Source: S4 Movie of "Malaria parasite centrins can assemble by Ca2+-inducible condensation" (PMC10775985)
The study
Centrins are small calcium-binding proteins found at eukaryotic centrosomes. The authors make centrins of the malaria parasite Plasmodium falciparum and of other species in E. coli, purify them, and test how the proteins behave in solution and in parasites.

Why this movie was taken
It is one of a set filming different purified centrins under the same conditions. There are no cells here: the sample is a solution of PfCen3 with a 6His tag, at a high concentration (193 µM), in 50 mM BisTris pH 7.1 at 37°C in a well plate. Calcium chloride was added to 2 mM; the plate was briefly taken off the microscope for this, so the moment of addition is probably not filmed. Single panel, greyscale transmitted light, no fluorescent marker shown. Frames are 1 s apart; the printed clock gives approximate time since calcium, from 30 to 292 s. The field is 50 x 50 µm. The caption also mentions EDTA (a calcium chelator), but the labels on the first and last frames mention only calcium.

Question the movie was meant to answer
Does the look of the PfCen3 solution change after calcium is added, and how does anything visible behave over time?

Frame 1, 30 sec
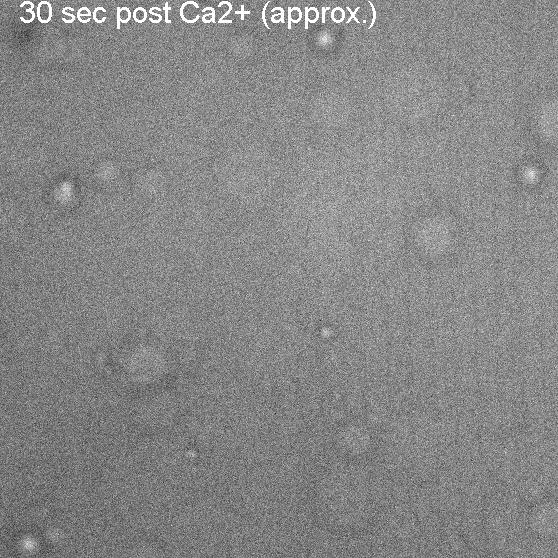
PfCen3 is the only protein here, at 193 µM in buffer, so anything that assembles must come from the protein itself rather than from cellular partners. Centrins resemble calmodulin: two lobes, each with a pair of EF-hands, joined by a helix. In other centrins, calcium binding opens a lobe and exposes hydrophobic surface, which can bind partners or drive self-association. In dividing *Plasmodium*, centrins sit at the centriolar plaque, the parasite's acentriolar microtubule-organizing centre. With 2 mM calcium there are about ten ions per protein, enough to fill even four sites each. The experiment asks whether PfCen3 then stays soluble, condenses into liquid droplets, or forms solid aggregates. Droplets should be round and fuse and relax, while aggregates should be irregular and stay so.

At about 30 s, most of the solution still looks uniform, but sparse bodies that refract light differently from it are already present. The sharpest are compact and roughly 1–2 µm across; the broader, fainter discs are probably similar bodies out of focus, so their true size is uncertain. They may be early protein-rich assemblies, but without a pre-calcium frame, pre-existing particles cannot be excluded. Growth, new bodies or fusion would support calcium-driven condensation.

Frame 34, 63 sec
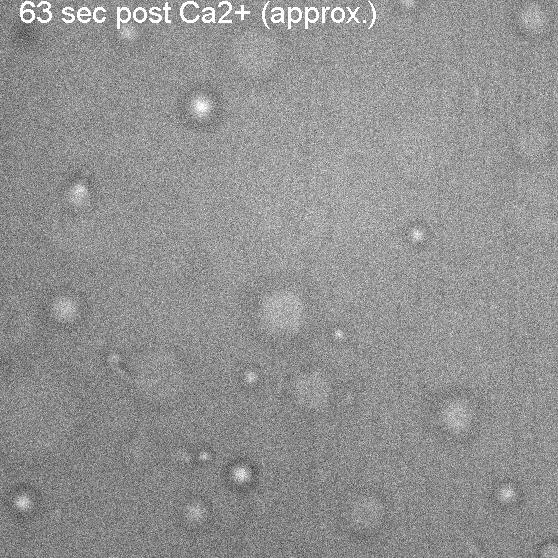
PfCen3 is probably still condensing: more compact, rounded bodies populate the solution at 63 s than at 30 s, and several stand out more strongly from the surrounding fluid. This fits calcium-bound PfCen3 self-associating into protein-rich droplets that grow by recruiting dissolved protein. However, dense bodies formed earlier could also be sinking into the focal plane, so a higher local count does not prove new nucleation.

Two populations now separate. Most bodies wander several micrometres within seconds and pass in and out of focus, as expected for freely suspended micrometre-sized particles in a watery buffer, where Brownian motion and gentle flow both contribute. A few hold their positions relative to one another, shifting together by only about 1 µm, and are probably stuck to the well bottom. These show no clear growth, and one stays lopsided, so they may be pre-existing particles or small aggregates. The mobile bodies' roundness suggests liquid, but I see no clear fusion to confirm it.

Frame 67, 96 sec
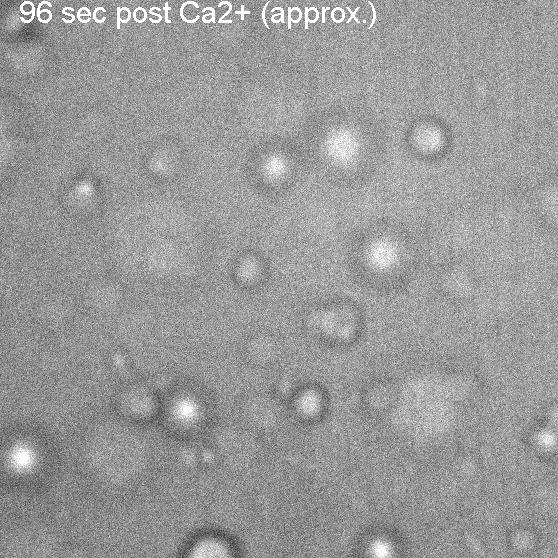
PfCen3 bodies now fuse as liquid drops do. At the lower edge, two neighbours with centres about 3 µm apart touch at 87–88 s, share one bright centre and a single dark rim by 90 s, and are one smoothly curved body by 91–92 s. Rounding within about 4 s means that surface tension easily overcomes the viscosity of the protein-rich phase; solid aggregates would have kept two lobes. The edge cuts off the lower part, so only the upper outline is seen to round.

Droplets are also more numerous and larger near the focal plane: several at 96 s have bright centres about 3 µm across, against 2 µm or less for most sharp bodies at 63 s. Fusion and recruitment of dissolved PfCen3 would both enlarge them, although larger droplets also sink faster and collect here. From about 80 s several linger nearly in place for 10–15 s, as if near or on the well bottom.

Another droplet overlies a small stuck speck and looks lobed, which may be overlap. The paired stuck specks have not grown, so they are probably debris or inert aggregate.

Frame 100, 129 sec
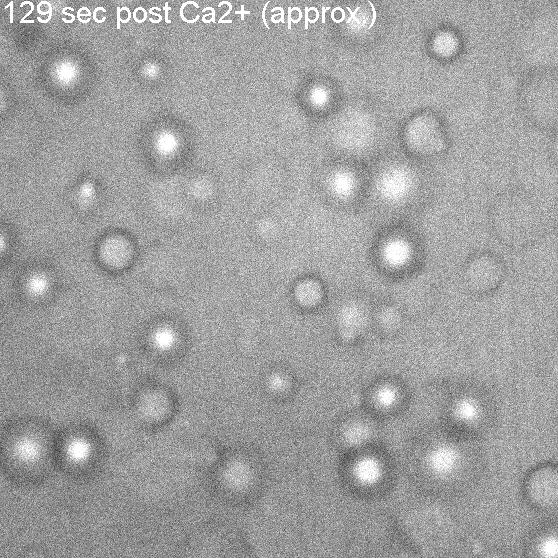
PfCen3 droplets are now landing on the well bottom and wetting it, which is liquid behaviour. Several follow the same course almost in place: a compact, bright centre, then a dark-rimmed disc, then a wider, fainter disc. One on the right goes from a bright centre about 3 µm across at 102–107 s to a pale disc of roughly 5 µm by 118 s, and the droplet that fused at the lower edge widens and pales in the same way by about 115 s. A rounded drop acts as a lens and brightens at its centre, and this weakens as it flattens. Simple sinking could mimic the sequence, but the stuck specks suggest that the bottom lies close to the focal plane, leaving little room below.

A settled drop can also take in a newcomer. Right of centre, a small bright droplet lands at the edge of a disc at 107–110 s, bulges inside a shared rim by 113–114 s, and has blended into one nearly round, wider disc by 116–117 s. This is probably a second fusion, completed in under 10 s.

New bright droplets keep arriving, so supply from the solution continues. Focus drifts from about 117 s until it is reset near 126 s, which makes exact counts and late paling in this interval unsafe.

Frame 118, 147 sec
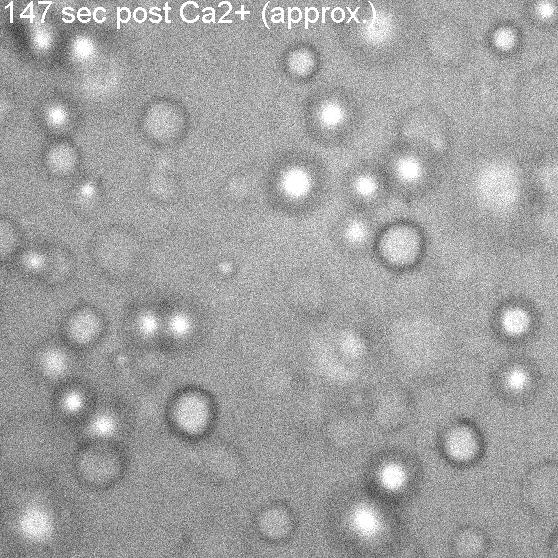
PfCen3 droplets are still raining out of solution onto the well bottom, where they stop and flatten. Near the centre, one droplet is a broad haze at 141 s and sharpens in place to a compact bright body by 147 s, as expected for a sphere sinking into focus.

The stage after arrival supports wetting more strongly than before, because the stuck speck at upper left keeps the same sharpness from about 129 s and so shows that focus is steady. An upper-left droplet stops moving sideways by 132 s, gains a dark rim by 135 s and is a pale disc about 4 µm across by 147 s, its rim having widened by about half a micrometre. One right of centre is likewise fixed from about 135 s before its bright centre gives way to a rimmed disc. A sphere resting on glass could not keep sinking through focus, so spreading is the better reading. Older discs fade almost to the background, probably thin caps.

Small droplets probably still fuse quickly: two touching bodies left of centre at 135 s are one round body at 136 s and stay single. Other neighbours, including a close pair at 147 s, remain distinct and may lie at different heights.

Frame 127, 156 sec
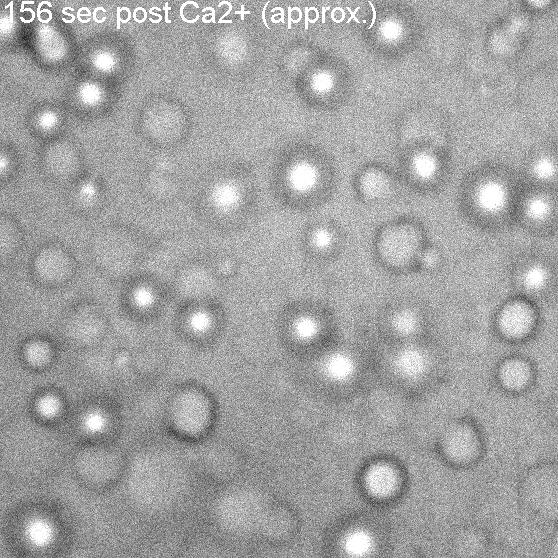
PfCen3 droplets keep settling and flattening on the well bottom, and two neighbours give the clearest example yet. Near the right edge, both stay fixed while their bright centres broaden into dark-rimmed discs, the larger about 3–4 µm across by 156 s. An older rimmed disc right of centre meanwhile pales in place. Their fixed positions, alongside a stuck speck whose sharpness does not change, make wetting the likely cause.

Supply continues from above: the blur near the centre resolves into two separate droplets, as does the fainter one to its right, and another near the right edge sharpens within about 3 s. Each blur was probably several droplets overlapping out of focus.

The close pair noted at 147 s drifts apart, from about 3 to 5 µm, so those droplets were not stuck together. Suspended neighbours therefore need not fuse, and may be passing at different heights. A two-lobed body at upper left persists from about 152 s, and its waist is shallower by 156 s: probably slow coalescence, though overlap is still possible.

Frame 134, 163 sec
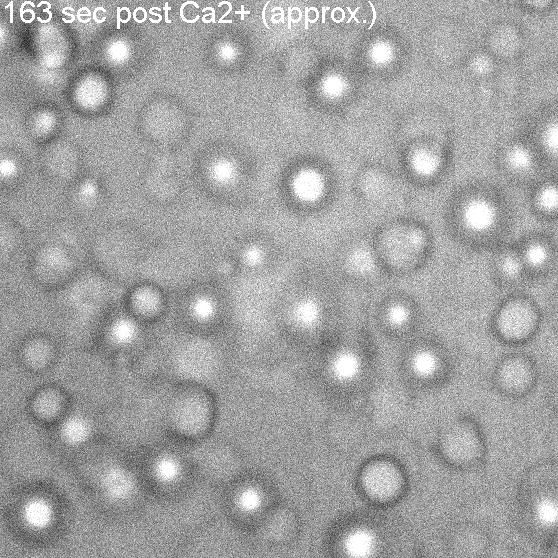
PfCen3 droplets keep arriving and spreading on the well bottom, each on its own schedule, as expected if each starts to wet when it lands. Two broad hazes at lower left sharpen into compact bright droplets within about 4 s. One haze thus mostly corresponds to one descending droplet here, rather than the several I suggested earlier.

Three droplets on the left hardly move while their bright centres widen into dark-rimmed discs 2–3 µm across. The two right-edge discs from the last note pale in place, and an older one right of centre has nearly vanished. Flattening weakens their lensing; the unchanged stuck speck argues against a focus change.

Contact does not ensure fusion. Two droplets right of centre appear to touch at 157–158 s, then separate by 163 s, probably having passed at different heights. A small body stays distinct against a roughly 4 µm disc from 160 s, so overlap is likelier than rapid merging. The upper-left body, however, has lost its waist and is a smooth oval by 158–160 s, so its two lobes are probably coalescing, more slowly than the pair that rounded within 4 s near 90 s.

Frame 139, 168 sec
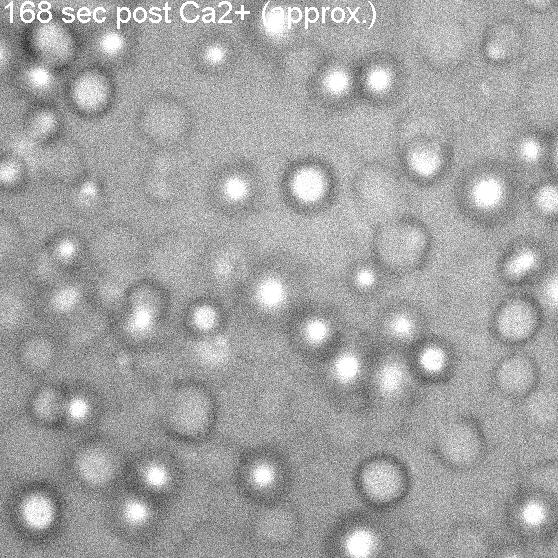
PfCen3 droplets are coalescing again: near the right edge, two bright bodies about 2.5 µm apart at 163 s close in, touch by about 165 s and become one elongated body with a shared dark rim by 166 s. By 168 s the body is shorter and its notch has filled, so this is probably fusion in progress, although it is not yet round. The upper-left body that joined at about 150 s is now nearly round, some 18 s later. Both fit a liquid that relaxes more slowly than the pair that rounded within about 4 s near 90 s.

Most encounters still do not end in merging. Left of centre, a mobile droplet comes to lie over the edge of a settled disc, yet both outlines remain visible for about 3 s. At far left, an elongated body at 166 s comes apart again within about 2 s, so it was overlap.

Supply continues, with broad hazes near the centre sharpening into bright droplets, while older settled discs hold position.

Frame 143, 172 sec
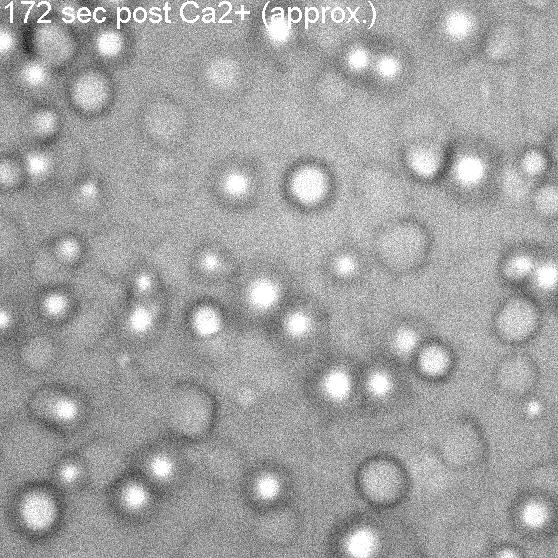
PfCen3 droplets still merge, but new arrivals complicate the picture. The right-edge pair has drawn in from a rod to one compact, egg-shaped bright body inside a rounded rim by 171–172 s, about 6 s after touching, so the two have probably fused. A third droplet has moved in since 170 s and abuts the merged body, giving a fresh two-lobed outline that belongs to a new contact.

Another candidate is at lower left: a bright droplet moves about 1 µm onto a settled disc, and their two outlines become one elongated rim by 171–172 s. The bright centre survives inside, as expected if a taller drop is feeding into a flattened one, though overlap remains possible. Other close neighbours, including the approaching pair at the top, stay distinct.

Right of centre, a fixed droplet widens into a rimmed disc, consistent with continued wetting. At lower left, however, another pale disc drifts and sharpens into a small bright droplet, so paleness alone does not identify a wetted cap, as I sometimes assumed.

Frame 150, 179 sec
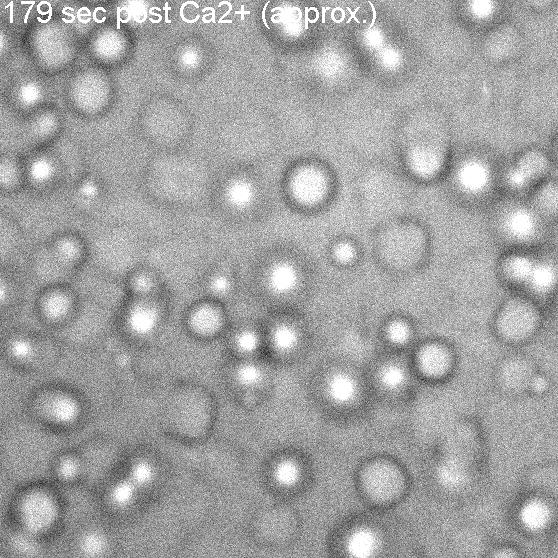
PfCen3 droplets are now meeting as suspended pairs without quickly merging. The top pair touches by about 174–176 s and swings some 40° as a unit, still dumbbell-shaped with two bright centres at 179 s. A second pair at lower left closes from about 3.5 to 2.5 µm and also keeps two centres. Tumbling together suggests weak sticking, though chance overlap is not excluded. If they truly touch, either a film of fluid or surface charge delays merging, or the protein-rich interior has become more viscous or gel-like than at about 90 s, when a pair rounded within 4 s.

At the right edge, the droplet that arrived at about 170 s remains a distinct lobe against the merged pair. At lower left, the droplet on its settled disc keeps one smooth oval rim while its centre broadens and dims, the better candidate for slow fusion.

Supply continues: hazes below centre and near the right edge sharpen into droplets within about 3 s. Left of centre, a fixed droplet broadens into a rimmed disc, consistent with further wetting.

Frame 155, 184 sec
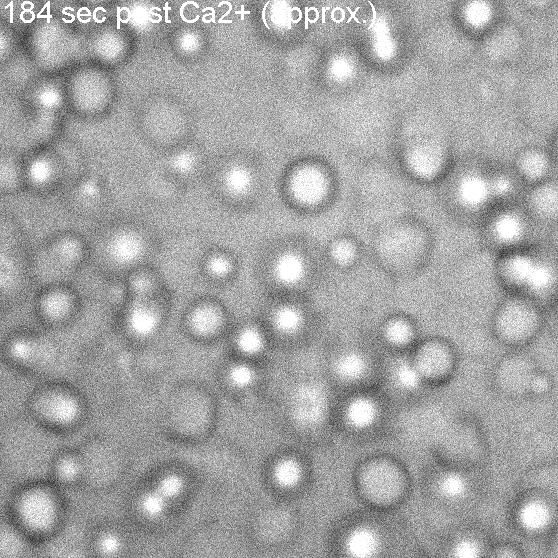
Suspended PfCen3 droplets now look as though they really adhere: the lower-left pair travels about 2.5 µm toward the centre as one unit, tilting back and forth, yet its centres stay roughly 2.3–2.6 µm apart. Independent Brownian particles would rarely keep step like this, so chance overlap is now unlikely. Its two lobes persist for at least 5 s, so either a fluid film still separates them or the protein-rich phase relaxes slowly.

The top pair has closed further into a continuous elongated body, possibly early coalescence, although tilting end-on could shorten it too, and the printed clock hides part of it. The latest arrival at the right edge is still a separate lobe on the merged pair, and the lower-left oval is still not round.

Other contacts remain transient: near the right edge, a small droplet slides off a fixed disc and leaves it intact. Fresh droplets sharpen from haze within seconds, and a fixed disc right of centre pales, consistent with continued settling and wetting, though several other settled discs barely change.

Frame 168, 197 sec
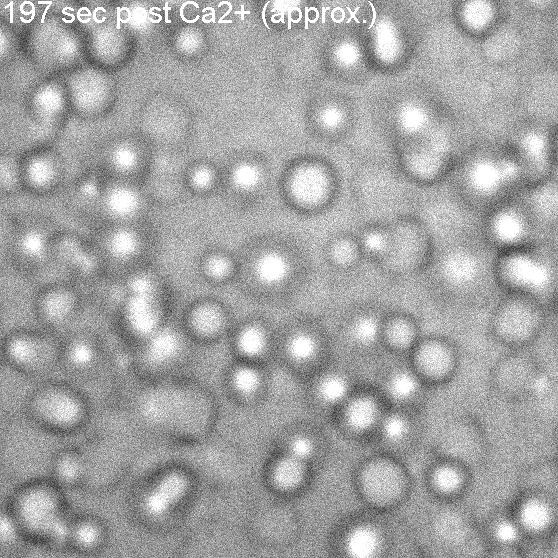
PfCen3 droplets that met earlier now look like they are slowly joining: in three places, the gap between two lobes fills in over about 13 s. The top pair has gone from a dumbbell to a smooth, dark-rimmed oval. At the right edge, the third droplet and the merged pair have lost most of the notch between them, and the lower-left pair, now holding position, has become a thick rod although its ends are no closer. The top pair's change is the best evidence for coalescence; blur at the lobes could exaggerate the other two. It fits a liquid that now relaxes slowly: the right-edge contact is still elongated about 26 s after the third droplet arrived. A viscous interior would do this, but adhesion to the well bottom could also pin the shape.

Supply continues. The haze below centre resolves by 186–188 s into two droplets, so my earlier one-haze, one-droplet reading does not always hold. One of these reaches a fixed droplet by about 195 s, still distinct at 197 s. Right of centre, another newcomer touches a neighbour and then backs away, so contact alone does not guarantee merging.

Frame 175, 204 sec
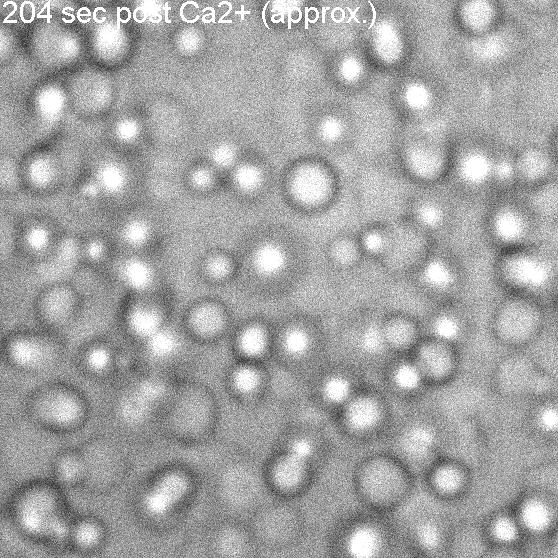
PfCen3 droplets now relax very slowly and have largely stopped spreading. The lower-left rod keeps two lobes and the right-edge contact is hardly changed, while the top oval may be slightly plumper. The gap-filling has therefore nearly stalled on this timescale, as a viscous or gel-like interior or pinning to the well bottom would produce. The droplet that reached its neighbour below centre also remains a distinct lobe about 9 s later.

Wetting weakens too. Two droplets that came to rest just left of and below the centre at about 178–181 s still have compact, bright centres more than 20 s later, whereas several that landed near 130–140 s had lost over half their central brightness within about 20 s, at the same focus. Stiffer droplets would spread less, though glass already coated with protein might also resist wetting.

Overlaps come apart instead. Left of centre, the upper part of an elongated stack sharpens into a separate droplet, leaving the settled pair beneath. Right of the top pair's column, a droplet drifts off a fixed, tongue-shaped body, which stays intact.

Droplets still arrive: a haze right of centre sharpens by 200 s, and another appears between two fixed neighbours by 202 s without merging.

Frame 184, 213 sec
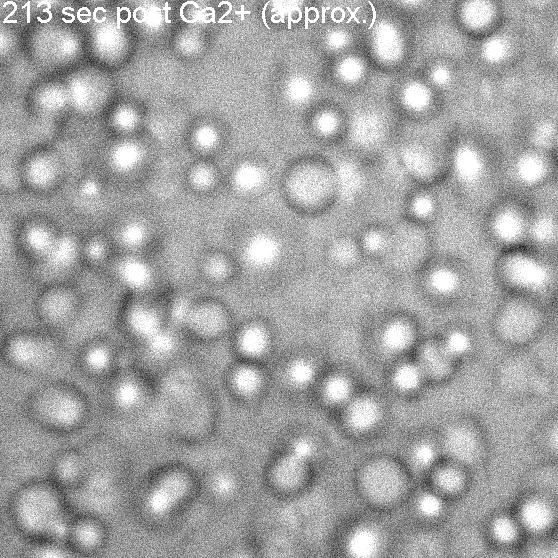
PfCen3 droplets continue to settle, but the ones already resting on the bottom have stopped changing shape. The roughly 4 µm droplet just above centre keeps the same rim width and, apart from a brief dimming as a haze drifts in beside it, the same central brightness, so it is no longer flattening. It stands in contrast to the pale discs left by the first arrivals. At lower left, the large body keeps a small bud where a newcomer attached at about 196 s.

The lower-left rod and top oval stay elongated, and the joined droplets below centre keep two lobes about 18 s after contact. The right-edge contact looks a little smoother, but its lobes are too blurred to show real merging. Slow or arrested relaxation fits, through a stiffening interior, although surface pinning could also limit rounding.

Right of centre, a bright body and an elongated outline alternate within seconds, so a mobile droplet is probably passing over a settled one. Another droplet leaves its neighbours and drifts about 3 µm toward a fixed pair without merging. Fresh droplets appear around the top oval, so supply from the solution persists.

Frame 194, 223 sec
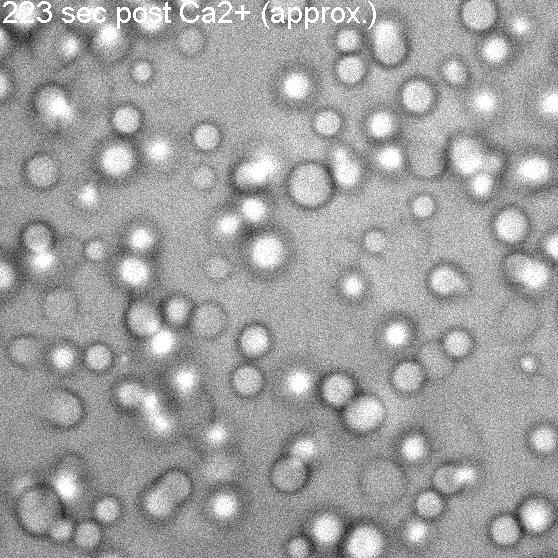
PfCen3 droplets changed little from 213 to about 221 s: settled ones held position while new hazes drifted in. Then, within about 2 s, nearly the whole population changed appearance together. Bright centres became crisp rimmed discs, rimmed discs paled, and hazes sharpened into bright bodies. Such synchrony points to a focus shift rather than a response of the protein. It does not explain the earlier paling, which affected single droplets one by one while a stuck speck stayed equally sharp from about 129 to 221 s.

The new plane instead separates two classes. Most later arrivals are separate, round bodies about 2–3 µm across, still near-spherical, whereas the discs of the first arrivals almost disappear, as thin caps lying lower on the glass would. PfCen3 thus wetted early but no longer does so readily.

The sharper view also tests the joins. The lower-left rod keeps a waist and the right-edge contact shows unequal lobes, so some apparent gap-filling was blur. The top pair has one continuous rim without a notch, so it has probably fused, yet stays elongated. Slow relaxation through viscosity, gelling or adhesion fits.

Near the centre, one haze resolves into two distinct droplets, showing that suspended material is still arriving.

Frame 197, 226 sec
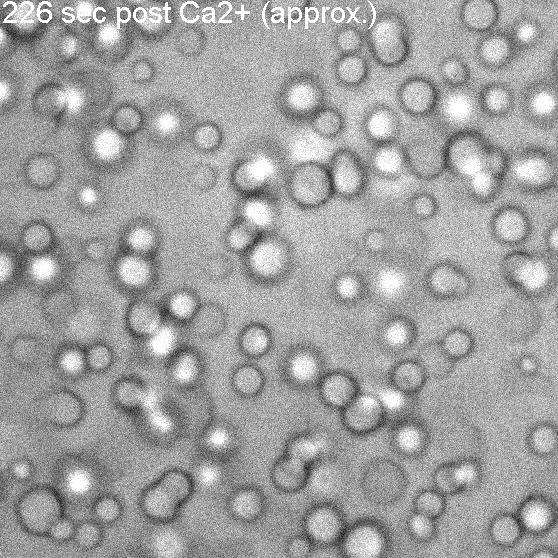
PfCen3 droplets are still being supplied from suspension: right of centre, a haze absent at 223 s appears within a second and sharpens into a bright droplet by 226 s, and others do the same near the upper right and lower left.

Some large droplets remain mobile. At upper left, a bright one roughly 3 µm across shifts about 1.5–2 µm toward a smaller neighbour, turning into a rimmed disc and back into a bright body on the way. It is probably bobbing through focus, so a disc appearance need not mean wetting.

One egg-shaped body beside the large central disc is the only new fusion candidate. Its two unequal lobes give way to a single smooth rim, though a residual focus change could hide a boundary. The lower-left rod keeps a distinct waist, so relaxation remains slow or blocked. At far left, two overlapping droplets slide apart intact.

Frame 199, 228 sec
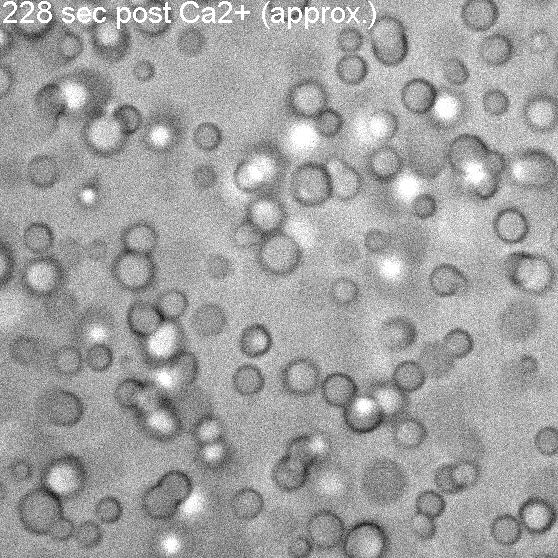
PfCen3 droplets hardly rearranged here. Between 227 and 228 s, nearly all of them changed look at once: bright centres became crisp rimmed discs, while pale discs turned into grey, full-sized ones. As at about 221–223 s, a focus shift explains this better than any protein response.

Seen this way, most separate droplets are smoothly round, about 1.5–4 µm across, as surface tension in a liquid would produce. The earliest wetted bodies look different: they show only as diffuse grey patches without a sharp rim, including the tongue-shaped one right of the top pair's column. They probably lie as low caps below the plane in which the spheres are sharp. The top pair is now a smooth oval without a waist.

One real movement is clear: at lower left, two small suspended droplets close from about 3.3 to 2.0 µm between centres within 2 s and now appear to touch, with both centres still distinct. Nearby, the two-lobed rod keeps its waist, so relaxation remains slow or blocked. The egg-shaped candidate now looks fainter, with the central disc's complete rim overlying it, so it probably lies at another height; its fusion stays unproven. A haze near the bottom edge sharpened by 227 s, before the shift, so droplets are still arriving.

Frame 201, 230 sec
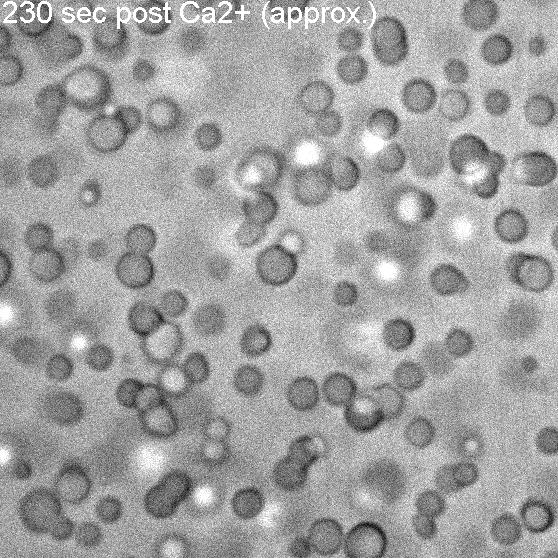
PfCen3 droplets keep meeting without merging, and some contacts come undone, so calcium-driven attraction between their surfaces is probably weak or slow to act. Just above the centre, a roughly 4 µm droplet that abutted its upper neighbour moves about 1 µm away, leaving a gap with both intact. It is therefore mobile, not pinned to the glass. At far left, two droplets close from about 3.5 to 2.6 µm between centres and now touch, still as separate discs. The small pair noted last time also keeps two complete outlines.

Most droplets turn from pale rings into grey discs together, again a focus change, which resolves an irregular lower-left mass into a short chain of rounded bodies. The two-lobed rod still has its waist. The former egg-shaped body looks rounder beside the central disc, but focus or reorientation could explain that, so rounding is unproven.

Bright droplets shift by 1–2 µm over others, and a haze sharpens beside the mobile droplet, so much material remains suspended.

